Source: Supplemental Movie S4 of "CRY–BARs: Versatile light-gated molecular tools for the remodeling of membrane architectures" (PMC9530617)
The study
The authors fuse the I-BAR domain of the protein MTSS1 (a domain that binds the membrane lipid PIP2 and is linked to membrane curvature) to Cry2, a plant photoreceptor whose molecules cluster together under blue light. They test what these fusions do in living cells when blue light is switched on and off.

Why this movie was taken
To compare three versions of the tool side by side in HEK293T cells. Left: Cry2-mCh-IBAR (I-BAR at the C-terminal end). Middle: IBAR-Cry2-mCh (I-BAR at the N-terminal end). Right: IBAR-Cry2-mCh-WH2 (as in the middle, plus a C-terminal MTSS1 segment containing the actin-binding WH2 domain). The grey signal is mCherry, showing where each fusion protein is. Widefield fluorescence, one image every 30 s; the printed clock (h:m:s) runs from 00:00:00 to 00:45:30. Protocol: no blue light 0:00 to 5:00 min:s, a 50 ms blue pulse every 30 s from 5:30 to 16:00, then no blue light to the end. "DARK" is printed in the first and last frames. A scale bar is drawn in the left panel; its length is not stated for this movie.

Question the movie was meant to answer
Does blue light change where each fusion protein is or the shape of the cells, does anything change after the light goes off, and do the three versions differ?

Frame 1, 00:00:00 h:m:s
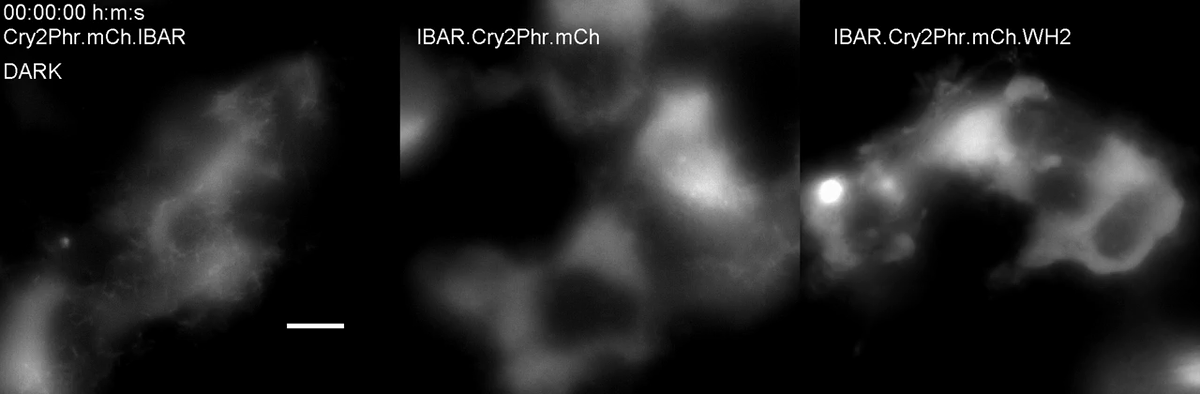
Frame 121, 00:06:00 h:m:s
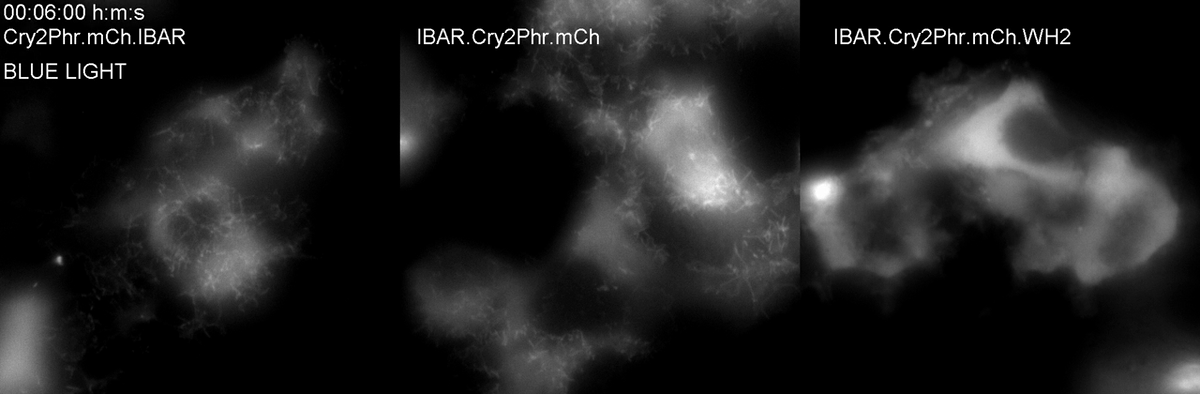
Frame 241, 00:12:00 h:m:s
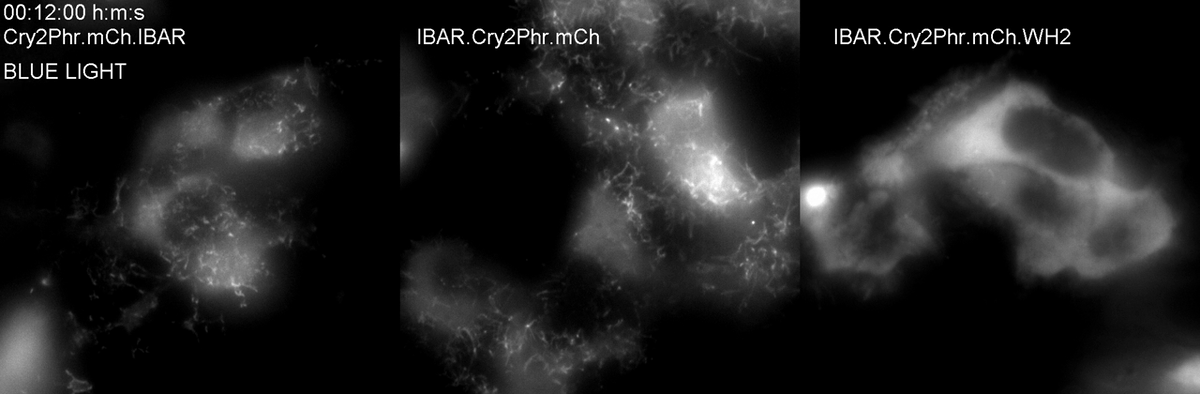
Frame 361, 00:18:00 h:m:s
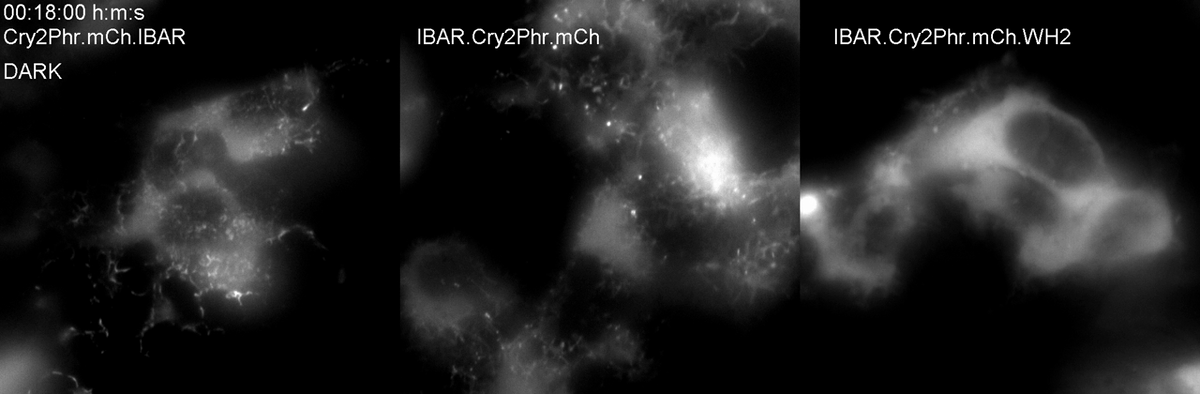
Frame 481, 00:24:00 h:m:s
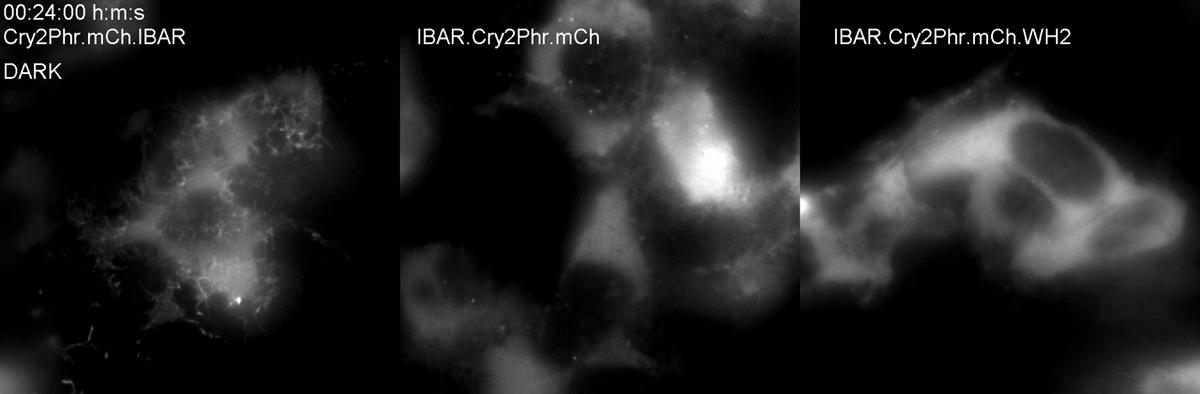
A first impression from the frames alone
IBAR-Cry2-mCh threads first elongate, then curl and bead while the light schedule is unchanged. Seen: threads brighten and lengthen until about 8:00, then from about 9:00 shorten, bend and break into beads and puncta, although pulses continue unchanged to 16:00. A simple bind-under-light switch predicts a rise to a plateau. Inference: cluster size may pass a threshold beyond which I-BAR-coated membrane is cross-linked, bundled or buckled, or begins to pearl, or it may lose its actin core. This would mean that a brief light dose promotes protrusions while a longer dose collapses them.

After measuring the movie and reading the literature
Light-lit cell threads later shorten and bead
In one filmed field, under steady blue-light pulses, the I-BAR fusion first lights up many thin threads and within minutes the bright threads become shorter and more bead-like, a change the source paper already reports and counts.

What cannot be tested comes first. Only the fusion itself is imaged in these cells, in one plane and with one light schedule, so the movie cannot show whether the membrane, the actin or only the label changes, nor whether dose rather than time matters. I mark the proposed mechanism 'cannot tell'.

What is seen, in one field: after 6:00 many bright threads appear, and from about 9:00 they look kinked and merged, and are studded with beads while pulses continue. Objects cut at half their own peak shorten from 17.2 px at 8 min to 12.1 px at 15 min, in 8 of 8 image tiles and 6 of 6 threshold settings; round objects rise from 21% to 29%, in 6 of 8 tiles. Simulated blur lengthens objects and weakens bright spots, the opposite of the movie, though it does raise the round fraction, so only shortening and the bright tail argue against defocus.

Three parts of the reader's account fail or stay open. Elongation to 8:00 is within error (3 of 7 tiles), and amplifying the 6:00 image reproduces the visible thread length at 8:00. Curling is visible by eye, but measured straightness ranges overlap. Net collapse is not seen: total thread length and object count hold from about 9:00 to 15:00 and fall after the pulses stop.

No other movie of this fusion exists here. The sister fusion Cry2-mCh-IBAR coalesces or retracts by eye in 4 of 4 movies; by measurement S2 agrees with noisy time points and S1A only in part, with no rounding. In S5, actin-GFP protrusions gather into lumps, so for that fusion more than the label changes. The most likely account is Cry2 oligomers gathering I-BAR and its protrusions (0.7); label patchiness is the main rival (0.18).

The source paper already reports this. Its text says the protrusions 'rapidly coalesced with continued light exposure', the legend gives clustering and retraction in 98% of 44 cells, and Fig. 6C plots protrusion number at about 1.3, 3.2 and 1.3 after 0, 5 and 10 min. My object count does not fall under light as theirs does, perhaps because I count all bright pieces, beads included; that is inference. Fig. 2B shows protrusions labelled before light in other cells, which fits labelling of existing filopodia. In vitro I-BAR domains on tubes (PMC4634128) and actin-twist coiling (PMC8960877) make beads and bends unsurprising. What is left as new is finer timing in one field; I score it low.

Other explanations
1. Label patchiness on unchanged protrusions. For: only mCherry is imaged; thread total is flat; with the sister fusion the paper says clusters and actin become distinct. Against: threads appear to merge and move together by eye; actin coalesces in S5 (sister fusion). Probability 0.18.
2. Focus change. For: widefield, no z-stack; blur alone raises the round fraction to 0.28. Against: blur lengthens objects and weakens the bright tail, the reverse of the movie; sharp beads and threads coexist at 15:00; authors saw clustering and retraction in 98% of 44 cells. Probability 0.06.
3. Ordinary filopodial buckling or coiling by actin twist (PMC8960877). Could add bending; does not explain beads. Probability 0.06 as main cause.
4. Loss of the actin core, or pearling: untested for this fusion. Actin stays in lumps with the sister fusion, against simple core loss there.
5. Short dose promotes, long dose collapses: untested; dose and elapsed time are the same variable here, and new protrusions cannot be told from newly labelled ones.

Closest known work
Nearest: PMC9530617, the source (passages and Figs 2, 3, 4, 6, 9, S1, S2 opened): same fusion and movie, same rise then coalescence under continued light. What is left as new is only 30 s timing and object length in one field.
PMC4634128 (passages opened): IRSp53 I-BAR forms protein-rich domains along membrane tubes in vitro; no light, clustering module or collapse.
PMC4956757 (passages opened): I-BAR nanotubes in vesicles, not stiffened, immobile at high density; no beading in passages read.
PMC8960877 (passages opened): filopodia buckle, coil and shorten by actin twist; no I-BAR clustering.
PMC6385187 and PMC5482817 (abstracts only): I-BAR alone gives non-dynamic protrusions; determinants of CRY2 clustering.

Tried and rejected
Whole-panel ridge area, 90th-percentile length and spot isotropy: weak or confounded by contrast. Elongation: rejected as unproven after the amplification control and tile test. Curling: straightness test run, ranges overlap. Rounding as proof against defocus: withdrawn, because blur also rounds objects. WH2 as a shape control: too few objects. Single threads were not traced.

